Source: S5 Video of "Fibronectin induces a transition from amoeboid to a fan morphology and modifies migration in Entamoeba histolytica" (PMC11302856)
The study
The authors film E. histolytica trophozoites on non-coated or fibronectin-coated glass, with and without cytoskeletal inhibitors, and compare adhesion, shape, movement and intracellular mechanics.

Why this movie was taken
It shows the BioFlow analysis of a freely moving trophozoite (strain HM-1:IMSS) on fibronectin-coated glass; a companion movie shows non-coated glass. No inhibitor is mentioned. The cell is labelled with Cell Tracker Red and imaged by spinning-disk confocal microscopy (63x); the raw image is grey. BioFlow follows the movement of image intensity, constrained by continuum mechanics, to estimate values inside the cell, overlaid as coloured marks (blue low, red high). The three panels show the same cell. They are unlabelled; from the caption order they are probably pressure (left), flow velocity (middle) and force (right). Pressure and force are relative to the cell's viscosity constant. Scale bar 10 µm. No clock is printed; the matching figure's snapshots are 105 ms apart, but the general methods give 300 ms per frame, so the interval is unsure. Many frames are repeats.

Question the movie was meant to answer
How are pressure, flow speed and force distributed inside an amoeba on fibronectin, and how do they change over time?

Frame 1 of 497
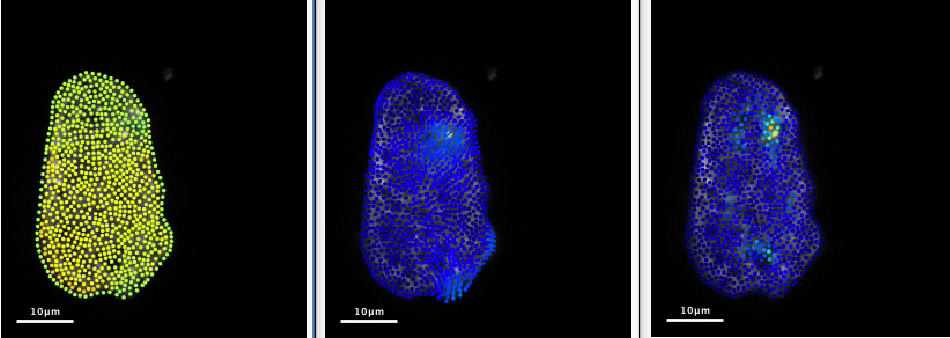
This is a single *Entamoeba histolytica* trophozoite, a crawling parasite about 40 µm long whose cytoplasm is filled with Cell Tracker Red. In this species, an actin cortex contracted by myosin II encloses fluid, granular cytoplasm. Contraction raises internal pressure, and where the cortex weakens or detaches from the membrane, cytoplasm pushes out a bleb or broad pseudopod. Fibronectin gives the parasite a matrix ligand, known from other work to engage integrin-like receptors and promote actin-rich adhesions. The experiment asks how pressure, flow and force are distributed inside a cell moving on that substrate; these are estimates from dye movement, not direct measurements.

At this moment the cell is elongated, with a smooth, narrower end and a broader end carrying a small side bulge. Most of its cytoplasm is moving slowly. Faster flow is confined to the bulge, the adjoining margin of the broad end, and an interior patch near the opposite end. The margin is probably being remodelled, but one frame cannot separate protrusion from retraction or identify the front. Estimated pressure is intermediate and fairly even, slightly lower around the interior patch, where force peaks. That focus coincides with bright internal material, so a moving granule or vesicle could explain it as well as local cytoskeletal pulling.

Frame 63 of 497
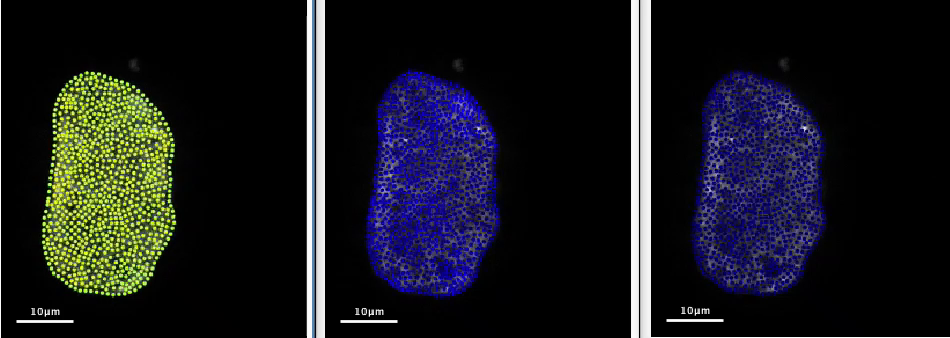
The trophozoite pushed out a short-lived burst of cytoplasm through its flank near the narrower end, then settled. Flow gathered at that margin and peaked as a fan running outward from the interior; the membrane bulged into a blunt point, and the fast flow then collapsed. At the peak, estimated pressure was lower inside the bulge than in the cell body, as expected if pressurised cytoplasm drains into a locally weakened cortex. Force rose modestly behind the bulge and in mid-cell, then faded. This fits a bleb-like protrusion, probably driven by actomyosin contraction, though actin is not labelled and a polymerisation-driven pseudopod remains possible.

The point has since blended into a broader, rounded flank as the neighbouring margin filled out, and pressure is even with little flow or force, so the cell widened without clearly travelling. The earlier interior patch lay just behind this site, making early flow towards the protrusion more likely than a granule alone.

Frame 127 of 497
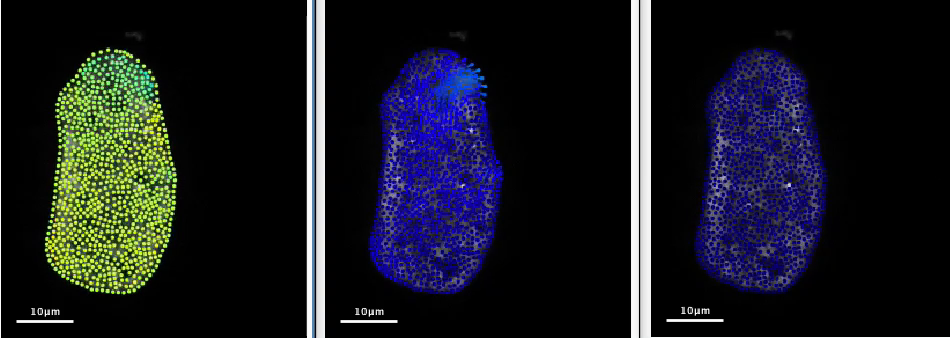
The trophozoite has now committed to one end, which it extends by about 4 µm in successive pulses. Cytoplasm first fanned into one shoulder of this end and squared it off, then flow nearly stopped. A second, stronger stream pushed the adjacent tip outward, and flow has now swung back to the shoulder as the end becomes a blunt lobe. Such stop-and-go, shifting outflow suggests repeated local cortical yielding, probably bleb-like, followed by cortex repair, though pulsed actin polymerisation could look similar.

During each pulse, estimated pressure is lowest in the protruding end and higher in the body behind, a gradient that would drive cytoplasm forward; it largely faded in the pause. Estimated force stays low throughout, so fast flow here needs no strong local force focus. The opposite end has barely moved and a bright granule near the flank stays almost in place, so the cell is stretching forward rather than yet translocating, perhaps held behind by fibronectin adhesion.

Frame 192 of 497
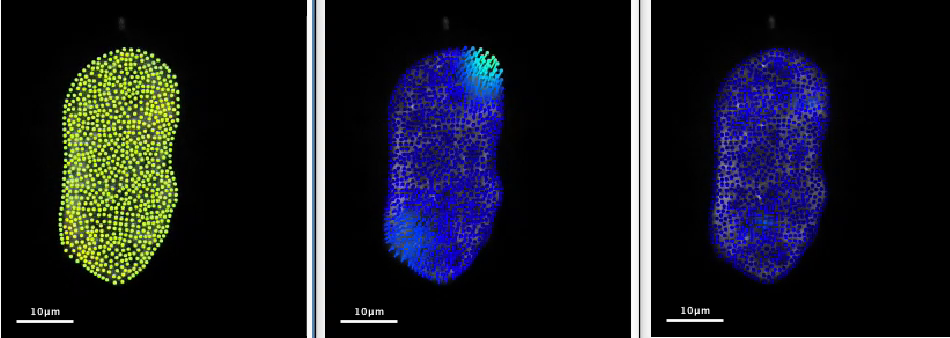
The trophozoite has moved from stretching to the beginnings of translocation: its leading end broadened while its rear drew in by about 4 µm. Outflow wandered from the leading shoulder to small sites along the same flank, nearly stopped, then returned more strongly to the shoulder and swept on to the tip. The shoulder advanced about 4 µm, filling the end into a wide, rounded lobe.

About half of the rear withdrawal came before this last surge, mostly while frontal outflow was weak, and the rest came with it, when a slower inward stream appeared at the rear corner. Rear actomyosin contraction and release of fibronectin adhesions probably feed cytoplasm forward, though neither is labelled. Slightly higher estimated pressure at that corner fits this, although the frontal pressure drop has now nearly disappeared. The cell's in-focus area shrank by about 8%, so some cytoplasm probably moved above the optical section rather than into the lobe.

Between the surges, force rose sharply beneath the shoulder and through mid-cell, with pressure raised throughout the cell. Force then faded to weak bands, while pressure fell below its earlier level during the near-stall and recovered as the surge grew. The rise could be a brief contraction, but nearby bright granules may have distorted the estimate. The fastest flow now coincides with low force.

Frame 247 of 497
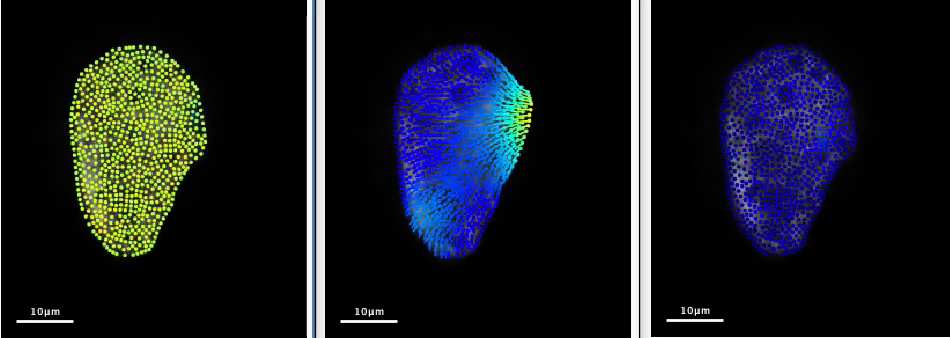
The trophozoite is now translocating and turning: it has redirected outflow from its leading shoulder into the adjoining flank while its rear retracts by about 6 µm. The shoulder stalled, but rear retraction continued. Cytoplasm then broke out at mid-flank as a small pointed bulge, halted there, and restarted just ahead of it. That second outflow swelled into the fastest, broadest fan, pushing the flank out about 5-6 µm. A slower stream links the shrinking rear with this lobe, strengthening the view that rear contraction feeds the protrusion. The old tip barely advanced, so the cell became about 4-5 µm shorter with little change in width. Its in-focus area shrank by a further 8%, so part of the withdrawn rear has probably gone into height.

Estimated pressure dipped within each flank protrusion, and once outflow left the first bulge it rose there, as cortical repair might allow. As the second fan built, pressure fell sharply through the whole interior, then recovered while the fan was still fast; a sudden release of confined cytoplasm would look like this, although the method estimates pressure only relative to the cell edge. Bands of force crossed mid-cell mainly while frontal flow was stalled, then faded before the largest surge. This time they accompanied moderately lower pressure cell-wide, which weakens my earlier suggestion of a brief whole-cell contraction; internal rearrangement or granule movement is equally plausible.

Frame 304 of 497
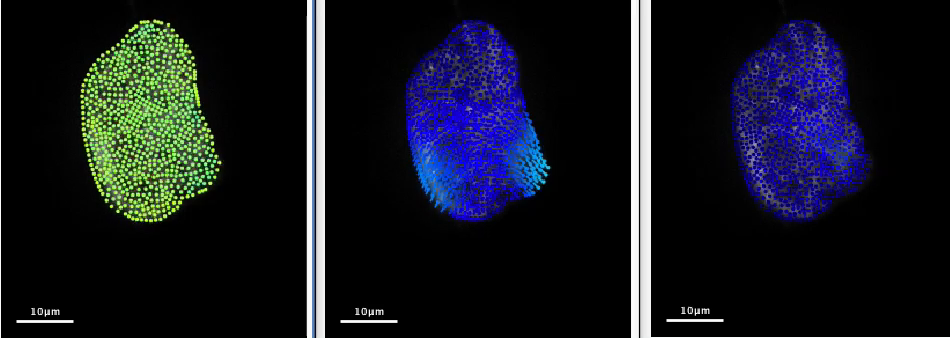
The trophozoite alternates outflow between two fronts while its rear keeps retracting, by about 6-7 µm. The flank fan collapsed almost at once; cytoplasm then broke out at the adjoining shoulder and swept onto the old tip, pushing it forward about 4 µm as a rounded lobe. As that lobe slowed, flow resumed at the flank, now on the rearward side of the earlier bulge, leaving a concave margin between the two protrusions. Probably each site stalls as its cortex is repaired, and pressurised cytoplasm escapes through the next weak spot. The in-focus area stopped shrinking midway through the tip outflow and began to grow again, so the cell may be starting to respread in this plane.

Retraction flow peaked as the tip slowed, just before the new flank surge, which supports rear contraction feeding the front, though not proving it. Pressure dipped inside the active lobes, and twice fell through the whole interior: once during strong tip outflow and once in the lull before the flank restarted. Such drops therefore do not need fast flow.

Force peaked sharply beneath the flank as its fan collapsed, consistent with braking or cortical repair. A second, broader force band, however, accompanied strong tip outflow, so force is not confined to stalls as I suggested; both episodes were brief.

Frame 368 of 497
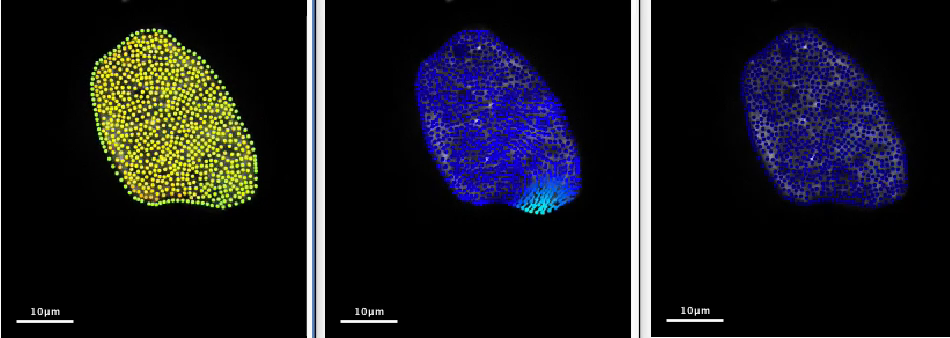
The trophozoite has turned, making its rearward flank the new leading end, which advanced about 7 µm. Cytoplasm first broke out in the concave margin between the old tip and the stalled flank lobe, fanned wide and filled the gap at a speed not seen earlier in this interval. Outflow then narrowed to a point farther rearward, swung around that bulge just as fast, and is now slowing at its corner. The old tip drew in about 2 µm and now trails, so front identity here is labile, probably set by wherever the cortex yields.

The retraction stream faded before the strongest outflows, which weakens my view that fast local rear contraction feeds each surge. The old rear margin still drew in by about 4 µm, so slower contraction around the body could suffice. The in-focus area grew by about 8%, so protrusion now outpaces retraction in this plane. Estimated pressure rose unevenly through the body while staying lower in each active lobe, and the stalled lobe regained pressure, as resealing would predict.

Force appeared as the gap first broke out and peaked along the outflow at its fastest, perhaps marking cortical yielding. The equally fast later stream at the corner carried almost none, so strong force is not required for fast flow.

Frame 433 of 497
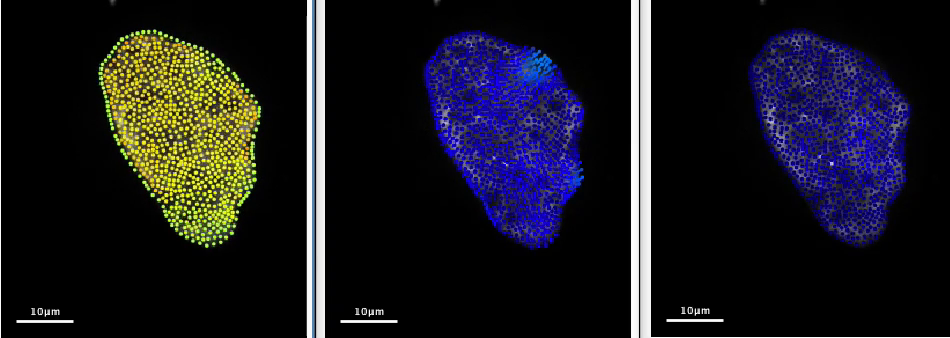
The trophozoite drives a new lobe out of the corner where I described flow as slowing; that flow instead re-accelerated into the fastest stream of this interval. A blunt lobe emerged beside a sharp notch and advanced about 6-7 µm. This shape suggests cytoplasm escaping through a local cortical weakness, probably a bleb, though a polymerisation-driven pseudopod is not excluded.

Outflow also opened a second front along the adjoining flank, persisting as a small point after the main lobe stalled. The cell then nearly paused, and the notch smoothed as the opposite margin drew in by about 3 µm, probably through cortical contraction and adhesion release. Weak outflows now probe two new flank sites.

Estimated pressure fell cell-wide while the burst was building, lowest in the active fronts. It rebounded part-way when flow was fastest and then fluctuated mildly, so release fits the start but there is no clean cycle of release and recharging. Force was weak at peak flow. Strong bands crossed mid-cell slightly later, while the lobe still streamed and just before its flow collapsed, so they could mark braking or internal rearrangement.

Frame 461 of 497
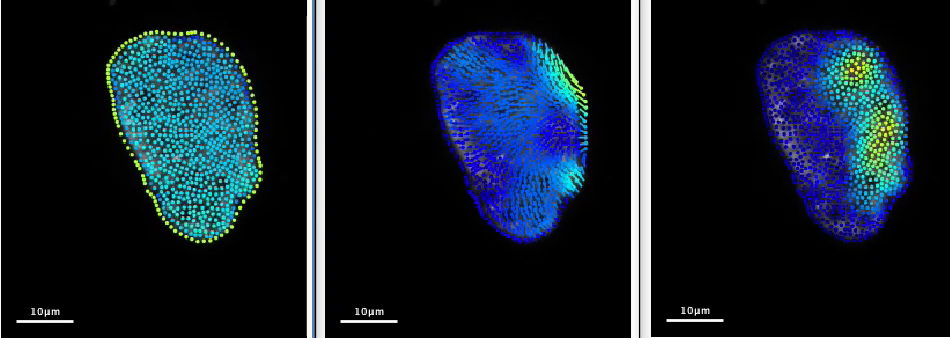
The trophozoite has channelled most of its outflow into one shoulder of the broad end, where one of the two weak probes grew steadily into a wide fan. The other probe, on the lower flank, died out. The shoulder rounded out by about 3 µm while the opposite margin drew in by about 1 µm, so the cell shifts slightly toward this side. Slow flow recruited from deep in the body suggests that contraction well away from the shoulder feeds it, as hydraulic coupling would allow.

At first, estimated pressure was slightly lower beneath the growing shoulder, as expected for a pressure-driven bleb. Brief, weak force patches appeared and vanished while the fan was still broadening.

The estimates then changed abruptly. Fast shoulder flow turned to run along the margin, flow at the lower flank pointed into the cell rather than out, interior pressure fell below the rim, and strong force appeared behind both sites. The outline hardly answered: at the latest step the shoulder did not advance, although its estimated flow had become much faster. Outflow into a bleb would push the margin out, so this is not simple pressure-driven protrusion. Local cytoskeletal pulling is possible, but the mismatch between flow and shape makes a poor model fit at least as likely.

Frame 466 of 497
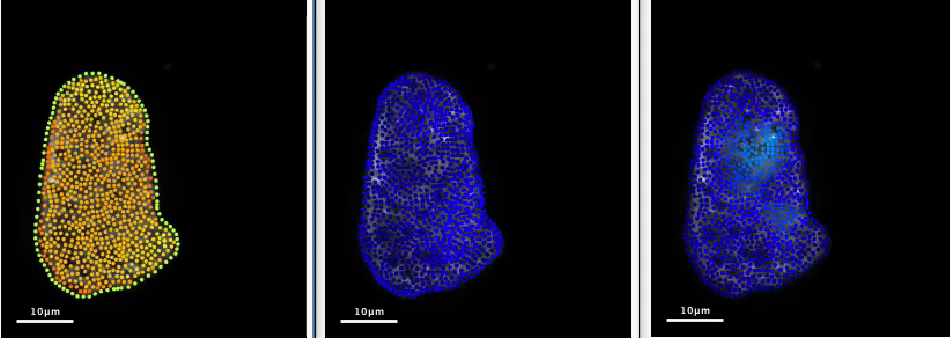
The trophozoite did not make this change by crawling: its whole body shifts by about 19 µm and takes on a different shape in a single step, after several frames in which nothing changed. The elongated body with a small side bulge closely matches the opening pose, although the bulge projects further, so the movie has probably jumped back close to the start of the sequence. The outcome of the last shoulder surge is therefore not shown, and the collapse of flow here cannot be read as that surge ending.

Taken as a separate state, the cell is nearly quiet. Cytoplasm barely flows, even in the bulge, while estimated pressure is high throughout the body and slightly lower in the bulge. A contracted cortex that has not yet yielded could look like this, which would suit a recharging phase before protrusion. Weak force is present mainly in an interior patch beside bright granules, so granule movement is a plausible source.

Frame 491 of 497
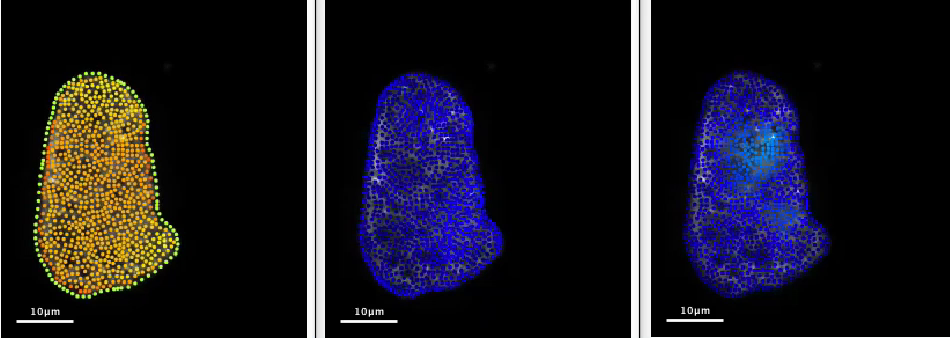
The trophozoite shows no new activity: its outline, side bulge, bright granules and estimated pressure, flow and force patterns all stay the same. Even the fine granular texture is unchanged, and a living amoeba that streams this readily would normally move its granules at least slightly, so this is almost certainly one held image rather than a real pause.

The hold therefore cannot show how long the quiet, high-pressure state lasts or whether an outflow follows, and it adds no support to my suggestion of a recharging phase. The interior force patch belongs to a single moment and cannot be taken to outlast the shoulder surge. Because it is not followed through time here, granule movement and local cytoskeletal pulling are still equally possible sources.

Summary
This *Entamoeba histolytica* trophozoite moves by sending cytoplasm out through one short-lived front after another while other margins draw in. Contraction of its cortex probably raises internal pressure until a weak site yields, but actin and myosin are unlabelled, so pulsed actin polymerisation remains possible. Times are given as frames because many repeat (about 119 distinct images before the jump) and the interval is uncertain.

A brief flank protrusion had settled by frame 63. The cell then stretched one end in pulses (63-127), and its rear began to retract, partly before the leading shoulder surged (to 192). Outflow next moved into the flank (192-247) and alternated between flank and tip (247-304) while the rear kept retracting. The rearward flank became the new front (304-368), a blunt lobe burst from its corner (368-433), and a shoulder then widened (433-461). The in-focus area fell by nearly a quarter between about 139 and 279, then regrew, so the cell also changed height or contact in ways one optical section cannot follow. By 466 the movie had jumped to a pose like the opening one and held it, so the last surge's outcome is not shown.

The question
The movie answers this partly. Flow is clearly localised: it is fastest in one or two marginal fronts, sometimes with slower inward flow at the opposite margin, and most of the body is slow (192, 304). Pressure is broad and fairly even, often slightly lower in active lobes. It also shifts through the whole interior, falling during the large flank surge (243-246), during tip outflow (283) and in a lull (303), and rising while the cell turned (367). The deepest fall, at 457-465, is doubtful because flow and outline disagree there. Force is usually weak, with brief interior patches or bands, and has no constant relation to flow: two equally fast outflows carried strong force (331) and almost none (359). In an earlier BioFlow study of this species, pressure led flow and flow led force by about a second each (PMC5569094); no such flow-force order is detectable in this single cell. These are relative estimates; absolute values, exact timing and fibronectin's effect cannot be judged here.

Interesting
1. Fronts stall and outflow often restarts next door. Freshly repaired cortex may briefly resist yielding while its neighbours remain weak. The switching is clear; the cause is a guess. Film labelled actin and membrane, measure restart distances and delays, and inhibit myosin II or actin assembly.

2. Opposite margins sometimes move together: slow inward flow at the rear accompanies frontal outflow (192, 304). This suggests hydraulic coupling, with moderate confidence, because about half of the rear withdrawal before 192 preceded the surge, the stream faded before other surges, and the changing in-focus area shows that material left and re-entered the plane. Film in 3D, track injected beads, or locally relax the rear cortex by laser.

3. Interior pressure crosses the rim value, below it in several surges and above it when the cell is quiet (491), while the rim estimate stays constant throughout, here and in the non-coated-glass movie. The method therefore probably fixes the edge, and cell-wide rises and falls are relative to it. The cell could still cycle between charging and release, but confidence is low because drops also came in lulls. Vary that edge condition, analyse synthetic flows, and compare with independent pressure or cortical-tension measurements.

